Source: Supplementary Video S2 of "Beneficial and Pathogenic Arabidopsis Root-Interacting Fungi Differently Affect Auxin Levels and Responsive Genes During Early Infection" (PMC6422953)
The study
The authors expose roots of Arabidopsis thaliana seedlings to four root-interacting fungi, two beneficial and two pathogenic, and follow the auxin response of the root during the first day of contact, alongside hormone measurements.

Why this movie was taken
It is one of five light sheet recordings (one control without spores, one per fungus). This one is the co-cultivation with the beneficial endophyte Piriformospora indica. A 12-day-old seedling carrying DR5::EGFP-DR5v2::tdTomato had 2 µl of spore suspension (2 × 10^6 spores/ml) put on its root tip and was held in low-melting agarose in nutrient medium. Red is tdTomato driven by the auxin-responsive DR5v2 promoter, so it reports auxin response, not auxin itself; the EGFP reporter is not shown. Single panel, 20x objective. Image stacks were taken every 30 min; the caption gives a 17 h recording (the methods say 24 h). The printed clock, apparently hours:minutes, runs from 1:00 to 17:00 in the usable frames. No scale bar in the frames.

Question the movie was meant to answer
Does the auxin reporter signal in the root change in strength or location over time after P. indica spores are applied, and if so when and where?

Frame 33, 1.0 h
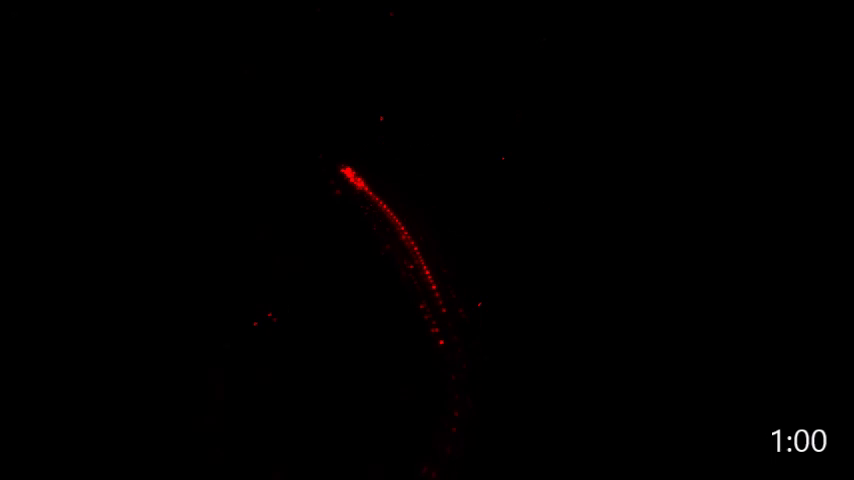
The root tip is a pole of auxin response. Auxin made in the shoot and locally in the tip is carried down the vascular cylinder by PIN exporters, collects around the quiescent centre and columella, and is partly returned through the outer layers. In cells that sense it, TIR1/AFB receptors trigger Aux/IAA degradation, freeing ARF activators to act on DR5v2. In the published line of this design tdTomato is nuclear, which fits the dots here, so each is probably one responding nucleus. Because the protein must be made and matures slowly, it lags behind auxin by hours and fades slowly.

The experiment asks whether P. indica, which makes auxin in culture and could also alter the plant's own synthesis or transport, disturbs this pattern. The fungus is unlabelled, so contact cannot be seen.

At 1 h the root shows a pattern typical of an undisturbed tip: a dense cluster of responding cells at the apex and a single file of nuclei running shootward, probably developing xylem within the stele. Nuclei become more widely spaced away from the apex, as expected where cells elongate. A short second file appears farther back, while flanking tissues respond only weakly. This is the baseline, probably set largely before the spores could act.

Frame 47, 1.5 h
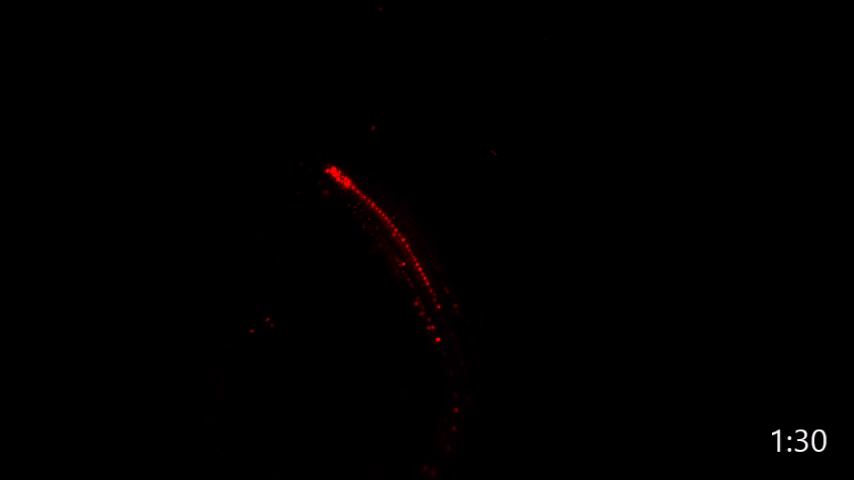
Cells beside the central file begin to give more auxin-response output while the apex changes position. Weak nuclei on both flanks behind the apex yield roughly 40% more signal than half an hour earlier, whereas the apical cluster and the file of probable xylem nuclei stay nearly constant and keep their continuity. A simple turn of the root should favour one flank, so it explains a gain on both poorly, but the signal is still faint and one step does not make a trend. With tdTomato lagging by hours, any auxin change behind it probably began earlier, and half an hour is too short to credit it to the fungus.

The nuclei at the apex shift farthest and those farther back progressively less. The apical part turns about 3–4° and the shootward part about 2–3°, so the root swings more than it curves, and the apex's distance from the bright nucleus at the shootward end of the short second file grows by only about 2%. That fits slight elongation with a little bending, probably from unequal growth on the two sides of the elongation zone. Specks outside the root also move, so part of the swing is probably shifting agarose rather than growth.

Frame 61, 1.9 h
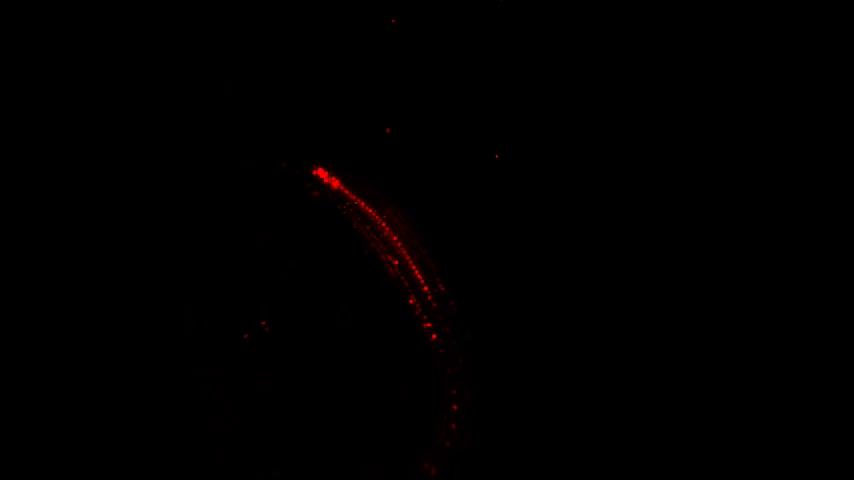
The flanking cells keep gaining auxin-response output while the root swings on. Behind the apex, signal rises by about a third on the concave side and by over half on the convex side, a second step in the same direction, and both flanks now give about twice their 1 h output. The apical cluster and the file of probable xylem nuclei remain strong, continuous and little changed, so a general gain in brightness is unlikely. A turn of the root or a change in light-sheet position could still add to it, though neither readily raises both flanks together. With tdTomato's slow maturation, the rise more likely reflects auxin signalling that began earlier, so a fungal effect remains unproven.

The apical part turns about 3° further and the shootward part about 1°, so the root curves slightly, while its distance from the apex to the shootward nuclei grows by only about 1%. Continued unequal elongation on the two flanks would do this. Specks in the medium move in differing directions, some opposite to the apex, which argues against a simple slide of the whole sample but leaves rotation or gel deformation possible.

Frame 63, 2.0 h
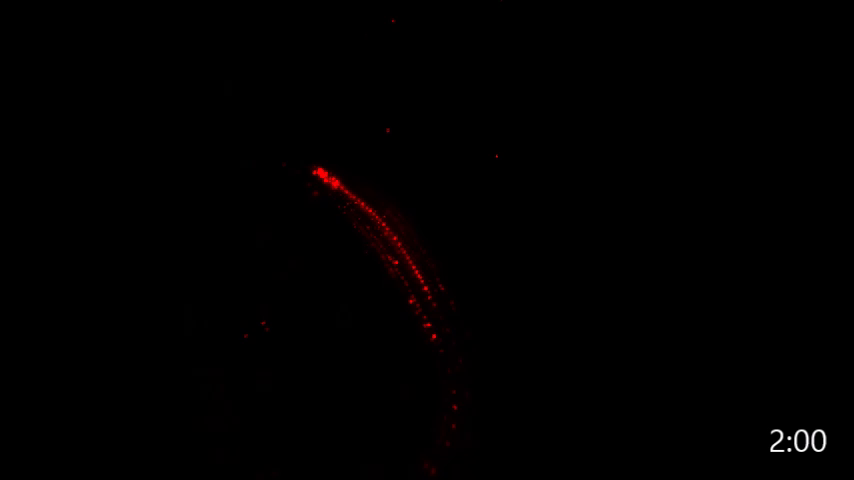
The root shows no new growth, bending or change in auxin response here. Every responding nucleus, from the apical cluster through the file of probable xylem nuclei to the weak flanking cells, keeps its position and brightness, and the specks in the medium have not moved either. With stacks taken every 30 min, this is almost certainly the same stack shown again with its 2:00 clock, so it is not evidence that the root paused or that its auxin response is stable.

The changes described at 1.9 h therefore probably belong to the 2 h time point: the further bend and the more visible flanking nuclei developed over about half an hour since the 1.5 h stack. The repeat adds no independent support for rising auxin response in the outer tissues, and a reporter response to P. indica remains undemonstrated.

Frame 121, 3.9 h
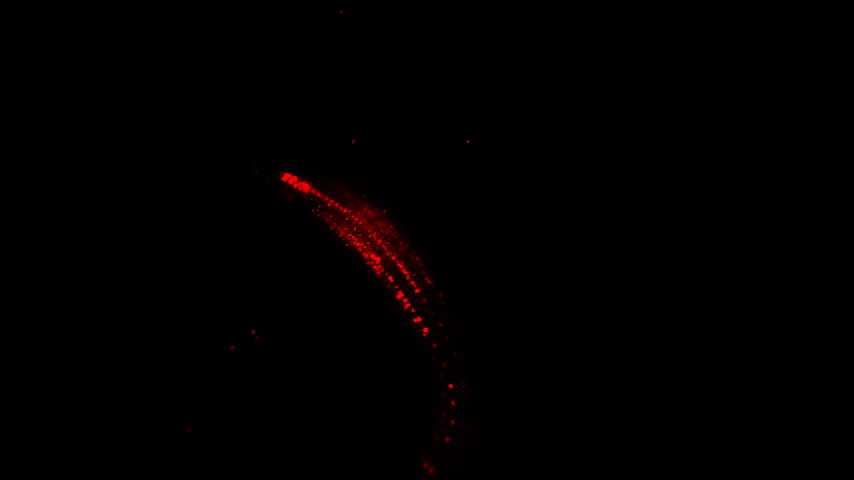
Cells alongside the probable xylem file are building up auxin response, and the rise is now too steady to be flicker. Behind the apex, output roughly triples on both flanks in two hours: on the concave side the same nuclei brighten from one stack to the next and more join them, while a diffuse signal strengthens on the convex side. Well shootward of this band, a few formerly faint nuclei also brighten, one of them about fivefold, so the response is not confined to the tip region. The nearly unchanged apical cluster and steady gel specks argue against a general gain in brightness, though the cluster may be saturated. Auxin redirected from the tip through the outer layers, or made locally, could do this; so could auxin or other signals from P. indica, or a response to mounting. A slight roll of the root could add to the effect, since the central file becomes less distinct. With tdTomato's lag, the underlying auxin change probably began hours earlier.

The apical part of the root turns about 8° and the shootward part about 4°, while distant gel specks turn about 6°. The root therefore curves a little more, but much of its swing is shared with the gel. The apex is about 3% farther from the shootward nuclei, suggesting slow elongation.

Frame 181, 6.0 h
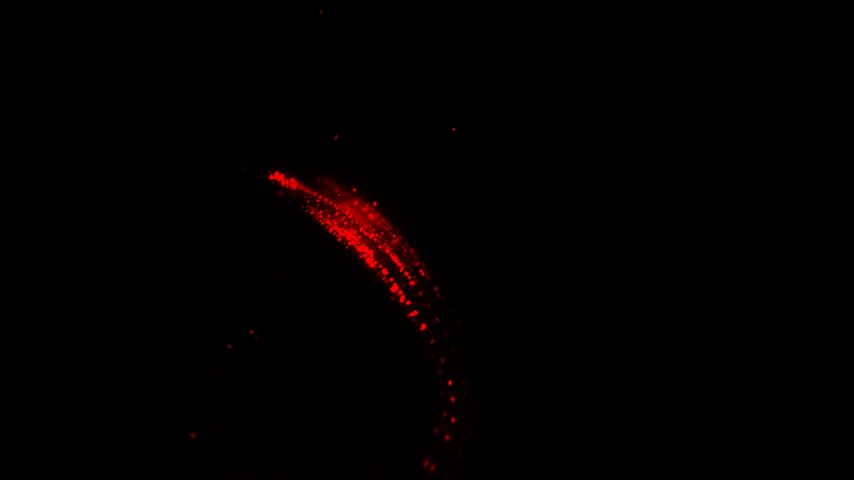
Cells on both flanks keep building up auxin response, in a band behind the apex. On the concave side, nuclei brighten until neighbours nearly merge; on the convex side, where output doubles, distinct nuclei emerge from the diffuse signal, including a few at the outer edge that are probably epidermal. A simple roll should favour one flank at the other's expense, so gain on both makes it a weaker explanation. The band does not advance toward the apex, whose cluster dims slightly, by roughly 10%. The sparse shootward file does respond: most of its nuclei gain a third to two thirds, while gel specks keep their brightness. The rise therefore extends well behind the band, though it is strongest in the band.

The root rotates about 3° with its gel, but lengthens only 2–3% in two hours, very little for a span that should include elongating cells. High auxin response can restrain elongation; conversely, slow growth would let stable tdTomato accumulate in cells that are not displaced. Fungal auxin, a host response and mounting stress all remain possible without the control.

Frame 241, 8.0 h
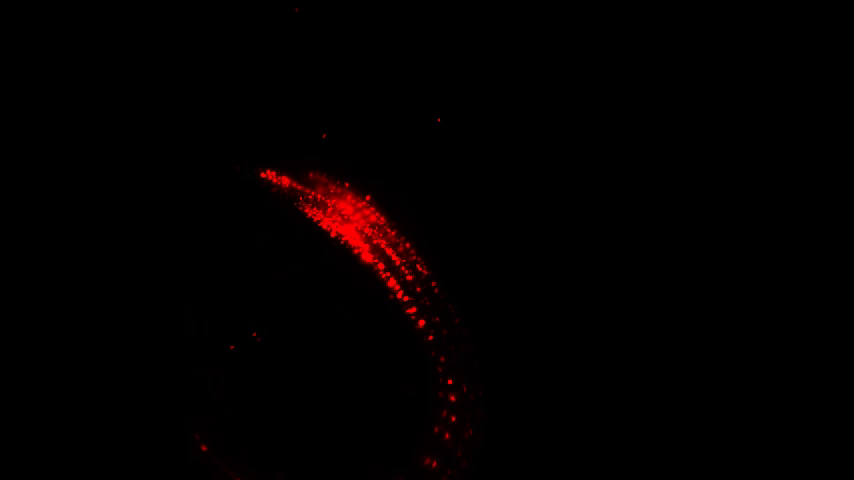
Cells in the band behind the apex keep raising auxin response, now fastest toward the middle of the band and on the convex side. There the diffuse signal resolves into bright nuclei, and the concave nuclei merge into a nearly saturated patch that masks the central file. At the shootward end of the concave row, one faint nucleus brightens, and nuclei of the sparse file beyond it gain further. Meanwhile the apical cluster becomes slightly weaker and its nuclei more separate, so output is shifting toward the flanks. Stronger shootward flow through the outer layers (AUX1 and PIN2 in other Arabidopsis roots) could cause this without extra auxin, but so could local synthesis or fungal auxin. Stable tdTomato also accumulates under constant signalling.

Growth is localised: the gap between the concave row's end and the bright shootward nucleus widens by about 6%, and nuclei along the shootward half of the row separate by about 5%, whereas the stretch from the apex to the patch lengthens by only about 1%. The most strongly responding cells are thus barely lengthening, while weaker responders behind them still elongate. Medium specks rotate about 4–5° and the root only about 1°, so gel and root no longer turn together.

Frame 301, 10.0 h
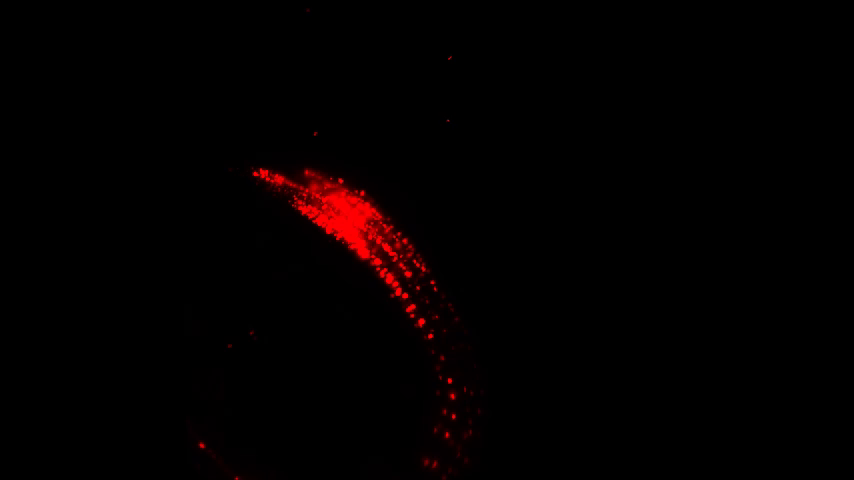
The cells in the band behind the apex continue to accumulate auxin-response output, and the response now spans the root's full visible width. The concave and convex groups brighten steadily and fuse by 10 h into one nearly saturated patch. A further rise there would be hidden, and overlap in depth prevents assigning it to particular tissues. Output still does not spread into the apical cluster, which gains no brightness, so the strongest increase remains regional. Continued auxin signalling or simple build-up of long-lived tdTomato at a constant promoter rate would both fit. Neither identifies P. indica as the source.

Elongation also seems regional. Nuclei along the shootward half of the concave row separate by about 6–7%, while the apex-to-patch distance changes by about 1%. The gap beyond the row, which widened up to 8 h, no longer does so. Strong response and little lengthening therefore coincide in the band, whereas moderately responding cells just behind it still elongate.

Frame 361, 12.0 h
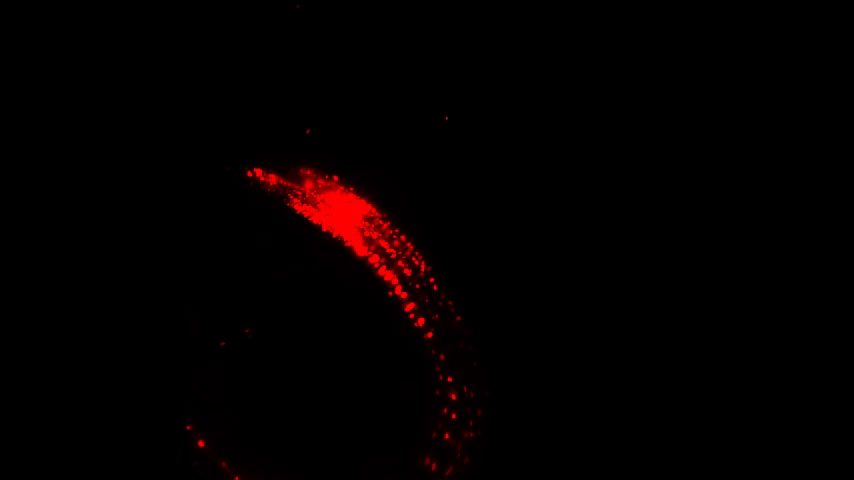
The cells of the band keep their auxin-response output high, and the gain now shows mainly around its margins. The saturated patch grows more solid. Shootward of it, more nuclei on the convex side become distinct, with a few faint ones appearing farther along that flank. Auxin moving shootward through the outer layers would fit, but so would slow tdTomato build-up in cells already responding. A diffuse bright spot also gains strength on the convex side just apical to the patch, probably one or more responding nuclei out of focus.

The apical cluster, already weaker than in the first hours, hardly changes here: its summed output stays within a few percent and a few strong nuclei dominate it. The earlier dimming has therefore slowed, and the band's further gain is not matched by a further loss at the tip. Output also rises in a separate root segment at the field's edge, where new nuclei become visible.

The root lengthens by only about 1%, mainly where concave-row nuclei behind the patch separate by about 4%. Nearby gel specks shift as far as the apex, so its displacement alone is not clear evidence of growth. Nothing here separates a P. indica effect from mounting stress.

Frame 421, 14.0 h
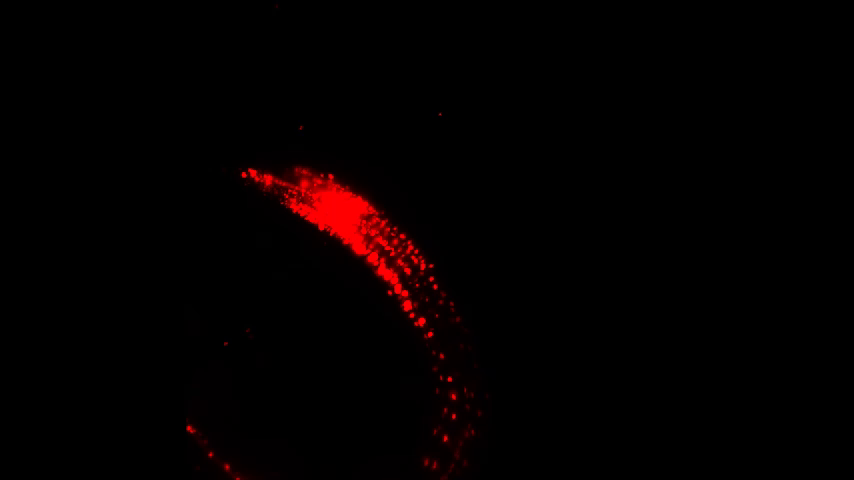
The band cells hold their high auxin-response output, and the remaining gain is modest and lies shootward of the patch. Concave-row nuclei nearest the saturated patch brighten and begin to merge with it, and convex nuclei behind it become fuller and more distinct. The sparse file beyond them barely changes. Continued shootward auxin flow could recruit these cells in order. They may equally be weaker responders in which long-lived tdTomato is still accumulating, and saturation hides whether the centre has levelled off.

The apical cluster keeps its few strong nuclei, so its thinning does not clearly continue. The diffuse convex spot persists, slightly weaker, and moves like the neighbouring nuclei rather than the medium specks. This supports an origin in the root or at its surface, probably out-of-focus nuclei.

The root lengthens only about 1%, while nearby gel specks travel farther than the apex, so elongation remains slow. The local pattern still does not identify P. indica as its cause.

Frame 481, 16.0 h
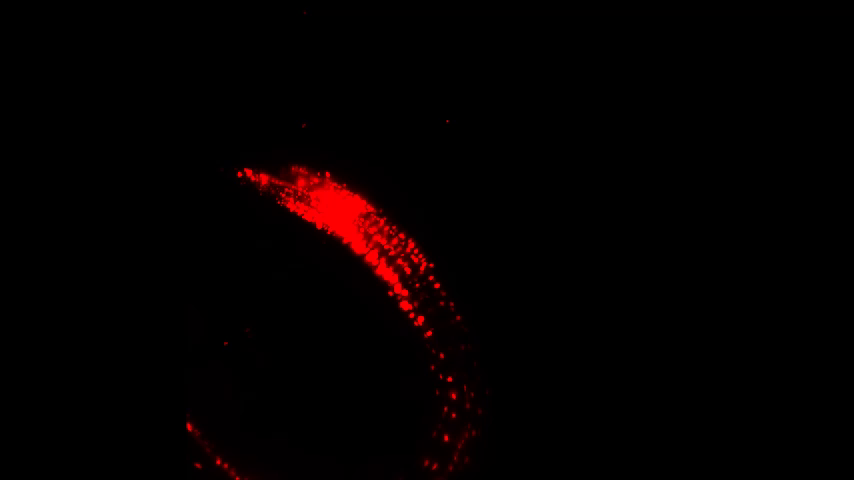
The band cells keep their high auxin-response output, and little is added over these two hours. The gain again lies mostly shootward of the saturated patch, where concave-row nuclei swell into a nearly continuous strip and convex nuclei become slightly fuller. A few faint nuclei beyond the row also become easier to see. Such slow filling suits long-lived tdTomato accumulating at a roughly constant promoter rate, with gradual recruitment by shootward auxin flow still possible. A separate root segment at the field's edge also shows more distinct nuclei. If that is not a focus change, output may be rising outside the band too, perhaps as a wider response.

The apical cluster keeps its few strong nuclei, and the diffuse convex spot stays at a constant distance from the apex. The root lengthens about 1%, from behind the apical region. Nearby gel specks now move opposite to the apex, so slow elongation explains its advance better than gel drift. A specific P. indica effect remains unproven.

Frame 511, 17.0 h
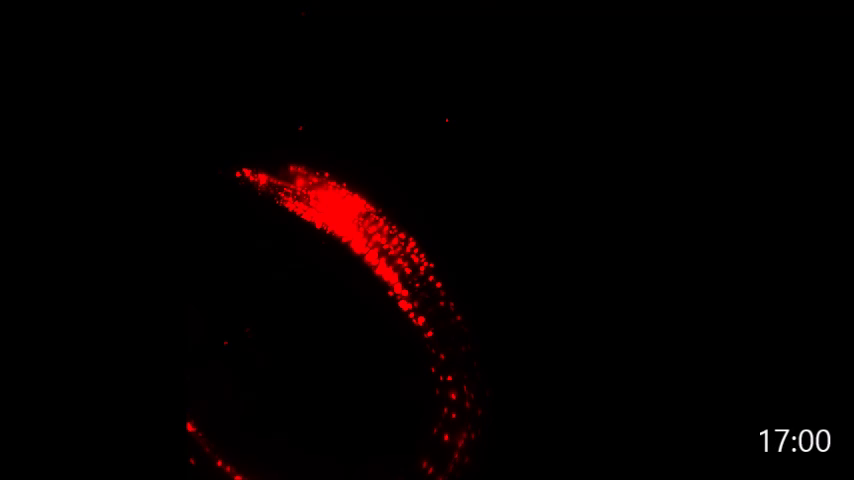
The band cells hold their auxin-response output over this last hour, with almost no further change. Concave-row nuclei just shootward of the saturated patch look marginally fuller, too small a step to count as new recruitment. The apical cluster and the diffuse convex spot show no clear gain. The separate root segment gains about a fifth, but part of this comes from a bright nucleus appearing at the very margin of the field, so a wider response is neither confirmed nor excluded. The root lengthens by at most about 1%, and the gel speck nearest the apex now moves the same way and farther, so drift could account for the apex's last step.

Across the recording, reporter output climbs on both flanks from the first hours, triples there between 2 and 4 h, spans the root by 10 h, then fills in mainly shootward, while the apex dims modestly. This could mean auxin response shifting from the tip into outer tissues, probably amplified by long-lived tdTomato. The spore-free control root also dims at its apex and recruits flank and shootward nuclei, but later and far more weakly. The pattern itself is therefore not specific to P. indica; at most its early start and strength are.

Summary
The root tip concentrates auxin through polar transport and local synthesis, and cells that sense it switch on DR5v2::tdTomato, whose long-lived protein records auxin response with a lag. At 1 h, response is strongest in the apical cluster and a central file of probable xylem nuclei, while flanking cells are weak. Output on both flanks behind the apex roughly doubles by 2 h and triples again by 4 h, and sparse nuclei farther shootward brighten too. By 8 h, convex nuclei are bright and concave ones merge. By 10 h the band spans the root's visible width and nears saturation. From 12 to 17 h, the gain lies mainly shootward. The apical cluster loses about a quarter of its output, much of it between 4 and 8 h. Over 16 h the root lengthens by only about 15% between the apex and distant shootward nuclei, about two thirds of it by 8 h. Some of its displacement comes from gel movement. Shootward auxin flow, local synthesis, fungal auxin and simple reporter accumulation could all contribute to the rise.

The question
Yes: reporter output changes in strength and location. It rises on both flanks behind the apex from 1–2 h, clearly by 4 h, crosses the root by 10 h, then fills shootward to 17 h. Total output grows about eightfold from 1 to 17 h. The spore-free control root shows a similar sequence, but later and weaker: faint flank nuclei appear at about 4 h, are distinct by 8–10 h and spread shootward from 12 to 17 h, and total output grows about 2.5-fold. Its apex dims as well. An early, strong flank response is thus the candidate P. indica effect, not the pattern itself. In the pathogen recordings root signal instead collapses, by about 3.5 h with A. brassicicola and 5 h with V. dahliae. With one root per treatment, saturation and unknown display settings, the movies cannot establish the cause. Published work does not settle it: P. indica makes auxin in culture, yet whole-root auxin in Arabidopsis was reported unchanged [PMC6094092].

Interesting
1. The apical cluster dims while the flanks gain. Auxin could be draining from the tip into the outer layers, or root-cap cells could be lost. The control apex dims similarly, so mounting, imaging or normal ageing of the tip is more likely than the fungus. A cell-outline marker with R2D2, an auxin input sensor, would test this, as would the same recording in aux1 and pin2 mutants.

2. The strongly responding band barely lengthens, whereas cells just shootward separate by about 5% from 6 to 8 h and 6–7% from 8 to 10 h. Auxin response may restrain elongation, or slow growth may let tdTomato accumulate. The control tip also advances fast at first and then slows, so slow growth is not specific to the fungus. Tracking membranes and a short-lived reporter, with and without an auxin-signalling inhibitor, could separate these.

3. A root segment at the field's edge, not visible at 1–2 h, appears as a faint line with nuclei by about 8 h and as a row of bright nuclei by 14–17 h. Because the control's shootward tissues also respond late, this could be a general response to mounting. Confidence is low, since focus or drift could reveal it. Wider imaging with labelled fungus and several control roots would test this.

